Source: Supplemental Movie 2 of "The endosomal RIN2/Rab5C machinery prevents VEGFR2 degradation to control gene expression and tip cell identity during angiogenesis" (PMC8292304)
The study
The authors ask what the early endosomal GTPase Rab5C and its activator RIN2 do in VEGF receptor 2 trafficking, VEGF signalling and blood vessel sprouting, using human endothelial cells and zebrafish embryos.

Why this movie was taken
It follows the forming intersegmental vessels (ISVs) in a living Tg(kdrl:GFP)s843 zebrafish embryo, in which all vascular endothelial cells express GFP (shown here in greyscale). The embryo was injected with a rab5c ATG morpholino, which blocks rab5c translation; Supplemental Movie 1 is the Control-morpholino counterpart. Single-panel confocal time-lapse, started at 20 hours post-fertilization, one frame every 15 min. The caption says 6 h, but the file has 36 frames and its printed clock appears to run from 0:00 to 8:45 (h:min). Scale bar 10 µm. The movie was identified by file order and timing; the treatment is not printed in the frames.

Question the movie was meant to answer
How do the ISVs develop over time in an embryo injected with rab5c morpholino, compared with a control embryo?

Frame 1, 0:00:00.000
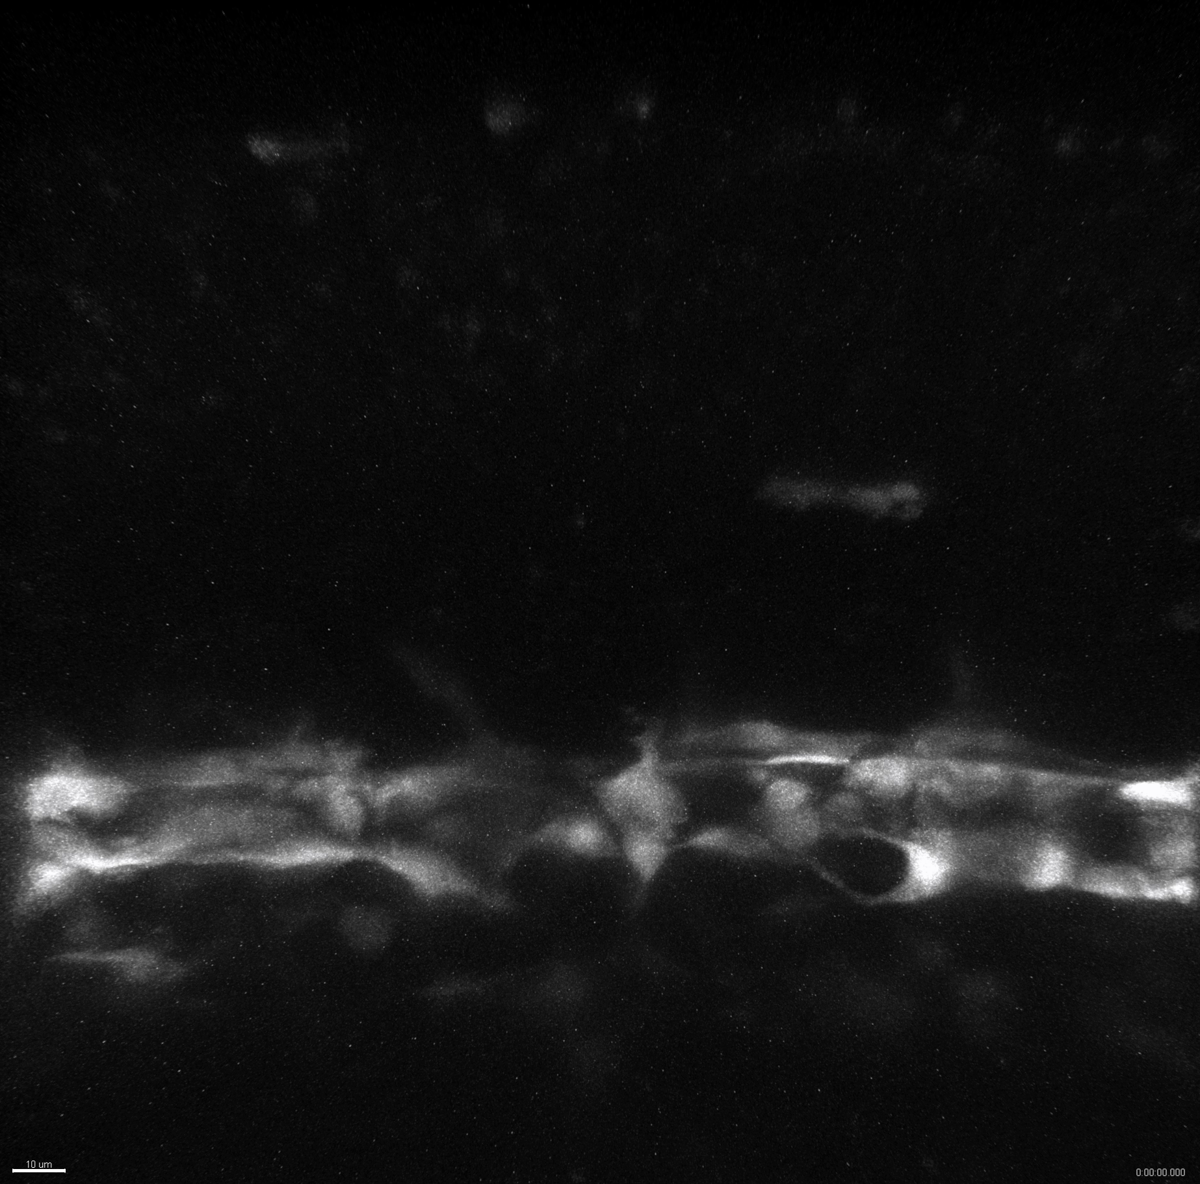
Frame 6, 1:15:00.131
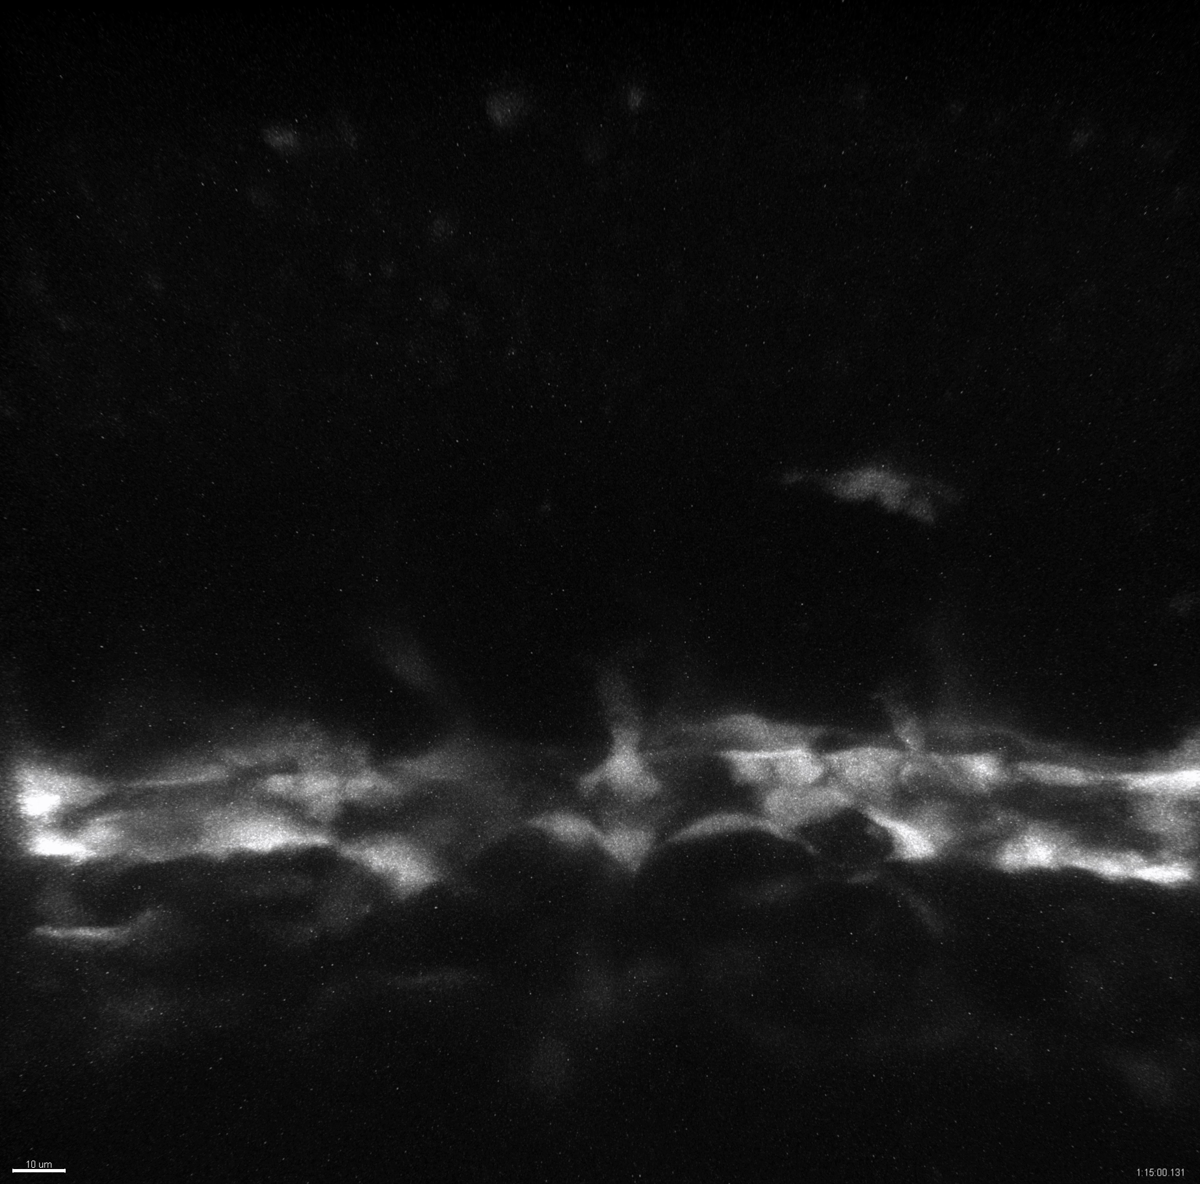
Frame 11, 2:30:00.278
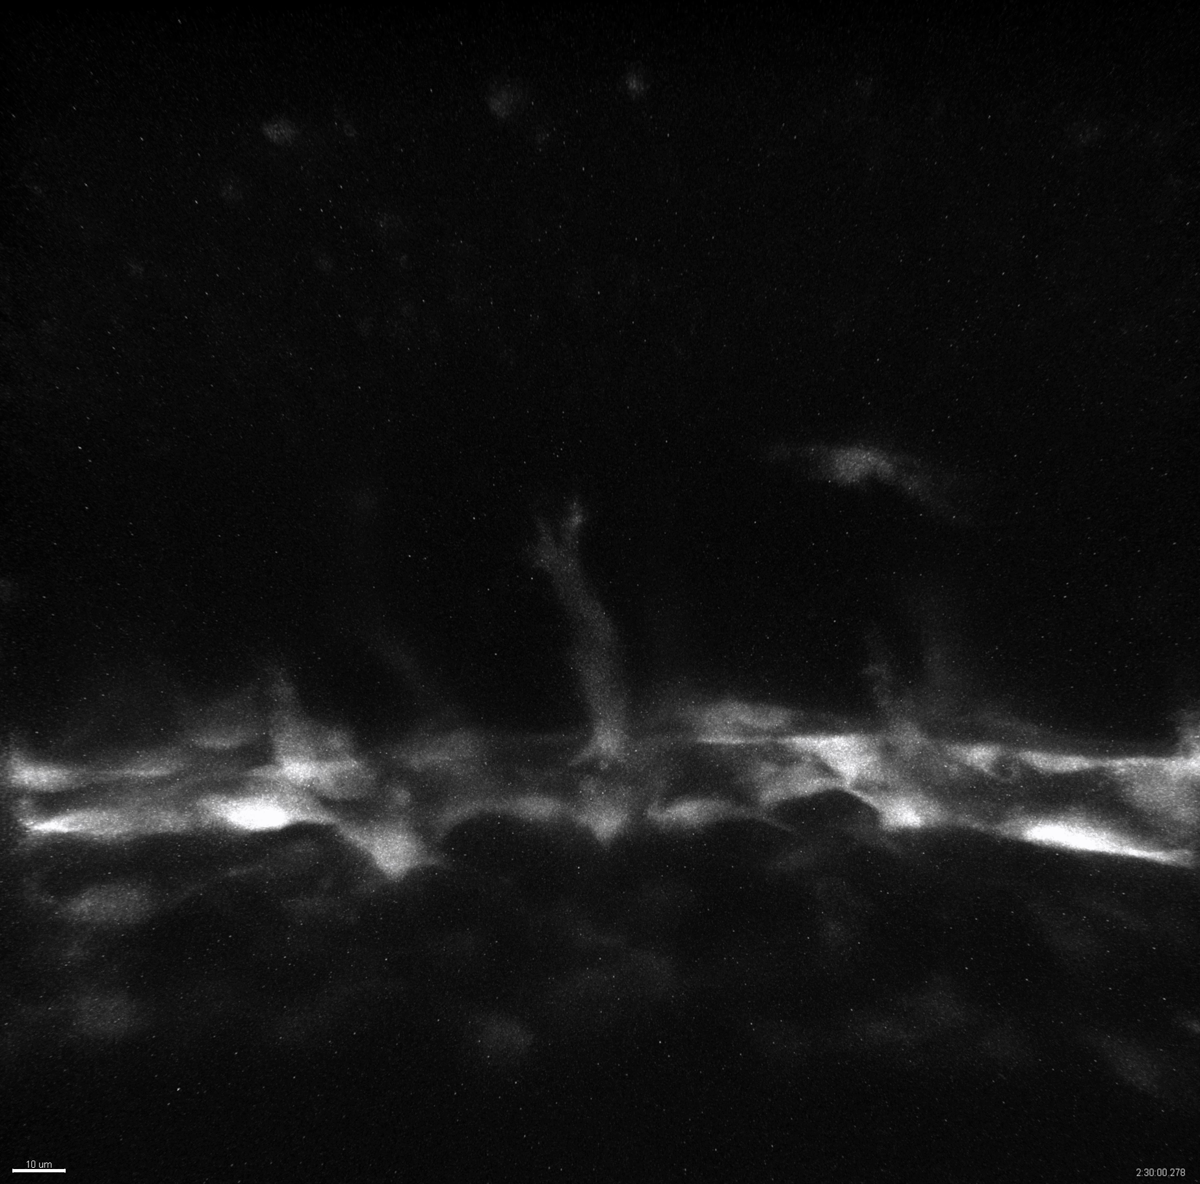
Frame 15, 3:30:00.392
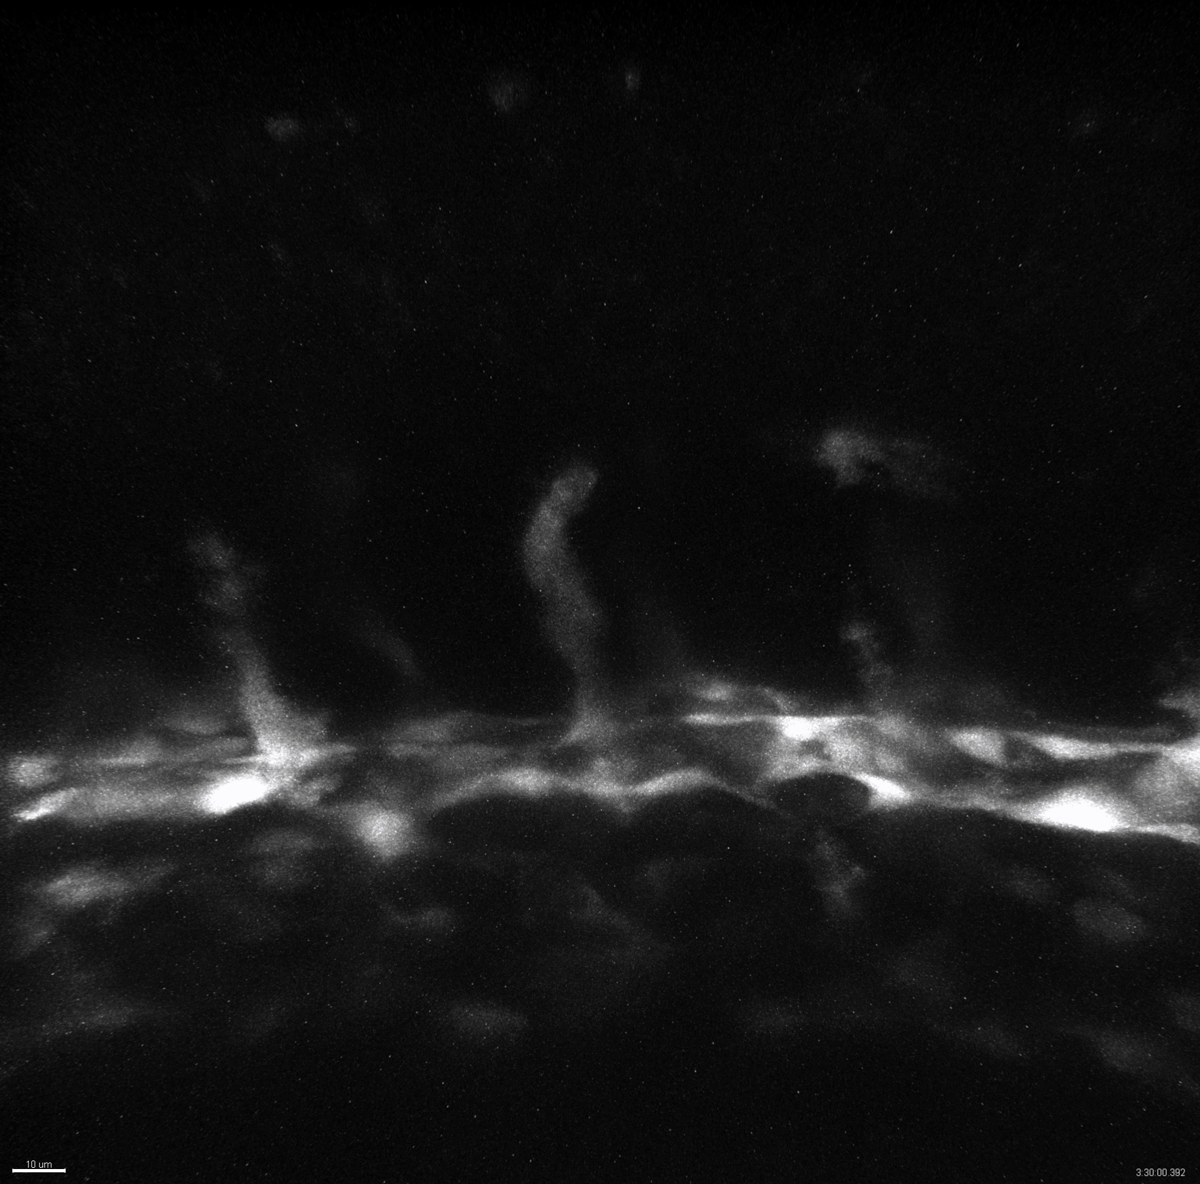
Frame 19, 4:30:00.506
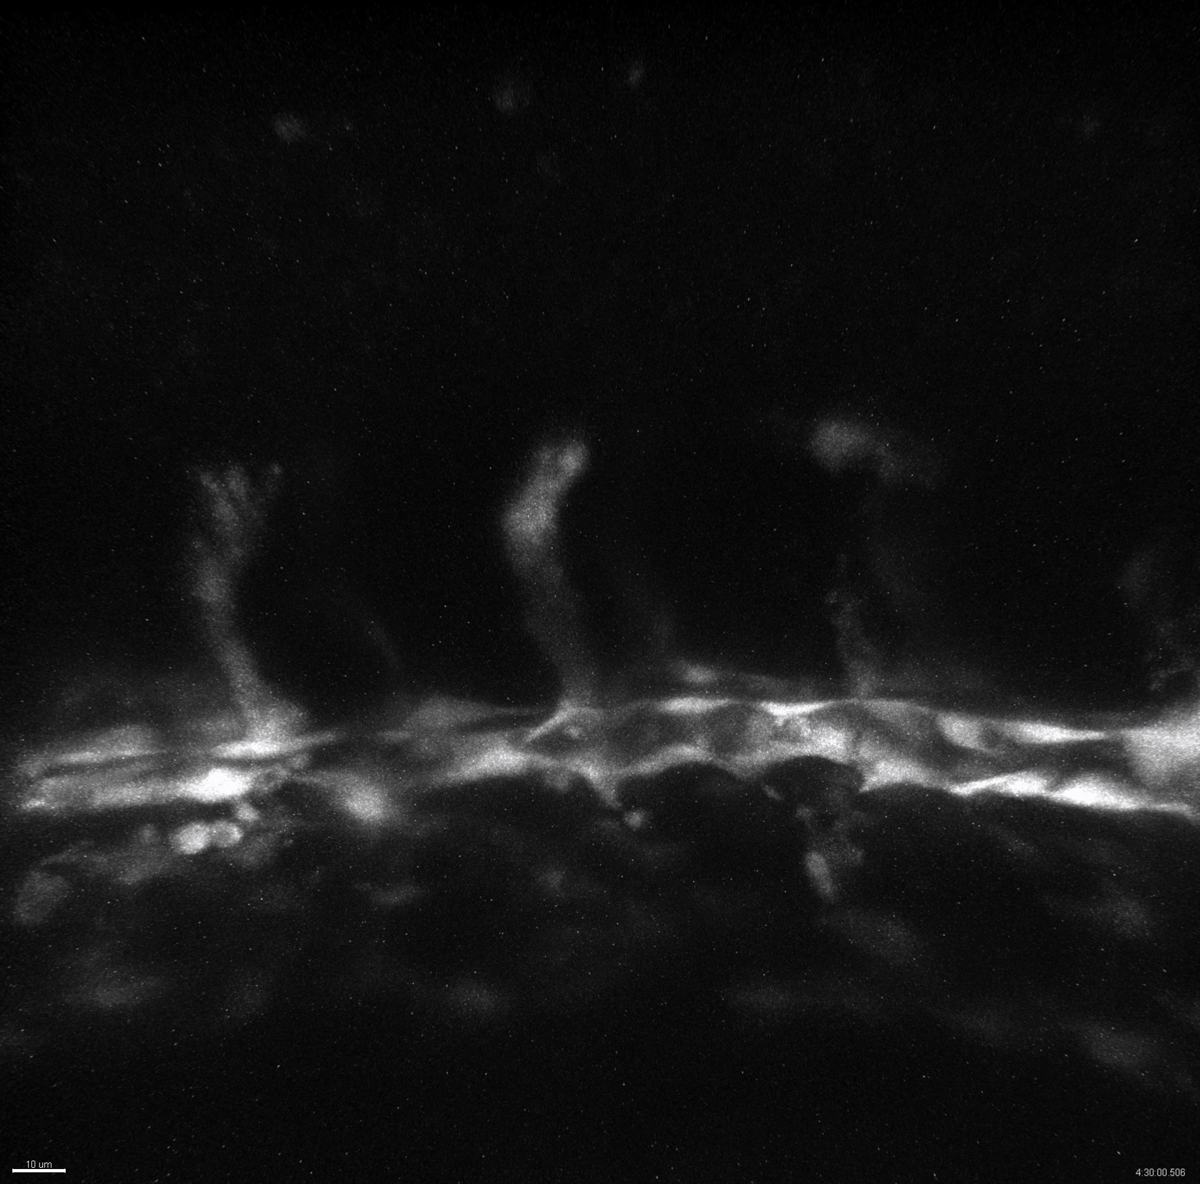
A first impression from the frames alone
A seemingly unattached cell waits at mid-trunk for hours and later caps a thin strand from the aorta. Seen: at 0:00 the cell lies well above the aorta with no visible link, elongated along the body axis. It holds its height, rounds up and changes shape. A patchy process rises below it from about 2:45, and a continuous thin strand joins the two by about 5:15-5:30. The cell then gathers over the strand. Inference: this could be a tip cell on a tether too dim to see, a cell that left the aorta early, a sprout from the other flank, or an independent cell captured by the growing process. The last would be ISV assembly from two separate parts, which is not the usual route. Overlap in depth is not excluded.

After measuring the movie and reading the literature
A lone vessel cell later meets a sprout
In one zebrafish embryo from the Rab5c-lowered group, one vessel-marked cell sat about 40 micrometres above the aorta with no visible link for over three hours, then appeared joined to it by a thin strand, at 1 of 3 sprout sites in view.

This is one cell, at one of three sprout sites in view, in one embryo. Depth and cell origin cannot be tested from the file, and the one attachment test that could be run, shared sideways motion of cell and strand, did not support attachment (correlations 0.25, 0.56, -0.41, 0.35; opposite shifts in frames 24-31).

Vessels between somites normally grow as sprouts whose leading cell stays linked to the aorta. The two neighbouring sprouts do so here: each is one piece with the aorta in 16 of 16 sampled frames. At the third site a kdrl:GFP-positive cell lies along the body axis, its centre about 44 um above the aorta, with ~39 um of dark tissue below. It keeps that height for hours and rounds up, aspect ratio 5.2 to 2.2, with steady brightness. The strongest path from cell to aorta sits at background in frames 1-3 and passes 5 grey levels only at frame 16; flanking tissue never exceeds 1.4. Injecting the later strand into early frames shows that an equally bright tether would be seen, half is borderline, and a filopodium would be missed.

The first reader's timing needs correcting. The aortic process is visible from 0:45-1:00, not 2:45. A faint second process lies under the cell from about 3:30-3:45, and one strand is traceable by 4:45. The cell then looks like its cap. The strand dims again over frames 26-30.

Two rivals stay strong. A tether may be too thin to see. Or the cell may belong to a blurred neighbouring sprout: the first faint link runs beside its tip, though averaged frames show a gap there too and the sharp strand later separates from the blur.

The control movie lacks such a cell, but its sprouts are already long. The second morphant series also lacks one. No link to Rab5c loss can be claimed.

The paper's text, where searched, does not mention it. Its Fig. 4c mutant panel shows at least two bright GFP bodies without a visible strand. Figs 3, 5, 7, S4 and S5 show no clear case. The nearest opened study describes somite-derived endothelial cells that bud singly but enter the aorta.

Verdict: the images show the event, with corrected timing; true two-part assembly is about one in four. Z-stacks at raised gain, filming from 16 hpf, and photoconversion of the lone cell, with counts in controls, would settle it.

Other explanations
1. Tip cell on a tether below detection, ~25%. For: half brightness is borderline, a filopodium invisible. Against: the aortic process climbs separately from frames 4-5 and the upper link appears only at 15-16.
2. Tip of the blurred neighbouring sprout (probably opposite flank or other depth), later overlapped or taken over by the near sprout, ~22%. For: blurred column at x~920-960, the cell's dim right arm points at it, and the first faint link in frames 15-17 runs beside its top. Against: averaged frames show a gap above it too (930-1000 px lane, rows 535-600: 0.02 and 0.36); from frame 20 the sharp strand runs to the near process and separates from the blur.
3. Depth overlap only, including a non-endothelial GFP cell, ~13%. For: shared motion not shown; axial orientation; other GFP spots dorsally. Against: the cell's lower right side is continuous with the strand in frames 22-31.
4. Focus drift, scaling or splice: no jump in flux or position seen in frames 1-31; frames 33-36 lose focus and are unused. Limited depth stays open; a control piece in Movie 3 also looks disconnected.

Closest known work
Nearest opened: PMC10495111 (passages): single etv2:GFP+ cells bud from the zebrafish dermomyotome from 12 somites and enter the dorsal aorta; meox1 knockdown still yields them at 22 hpf. Same: lone endothelial cells outside the aorta. Differs: destination is the aorta; no passage found puts them at an ISV tip.
PMC8292304 (opened, source): unattached-looking GFP bodies in a mutant still; no time course, count or comment found.
PMC2685470 (passages): VE-cadherin morphant ISV filopodia touch neighbours then detach; the order is the reverse.
PMC3471071 (passages): Hlx1 and stalk-cell potential; no isolated cell in the passages found.
PMC8863375, PMC4468421 (search openings only): angioblast migration to the midline.
From memory, untested: coalescence of single angioblasts is known in other vessels and species.
LEFT AS NEW: only a live sequence in which one apparently unlinked cell at ISV height is later bridged to the aorta.

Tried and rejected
Transit or bleaching of the cell: rejected, flux and height steady. Faint-strand explanation: rejected only for a strand as bright as the later one. Shared-motion test of attachment: did not support it, tracker unreliable. My earlier use of 'the body gathers over the strand' as evidence for attachment is withdrawn, since the cell centre and upper strand shift in opposite directions in frames 24-31. Front heights after frame 21 and cell tracking after frame 27: discarded, row limits and upward drift break them. High-pass kymograph: too noisy to time contact better than frames 15-20. Control movie as a clean negative: rejected, sprouts already advanced.

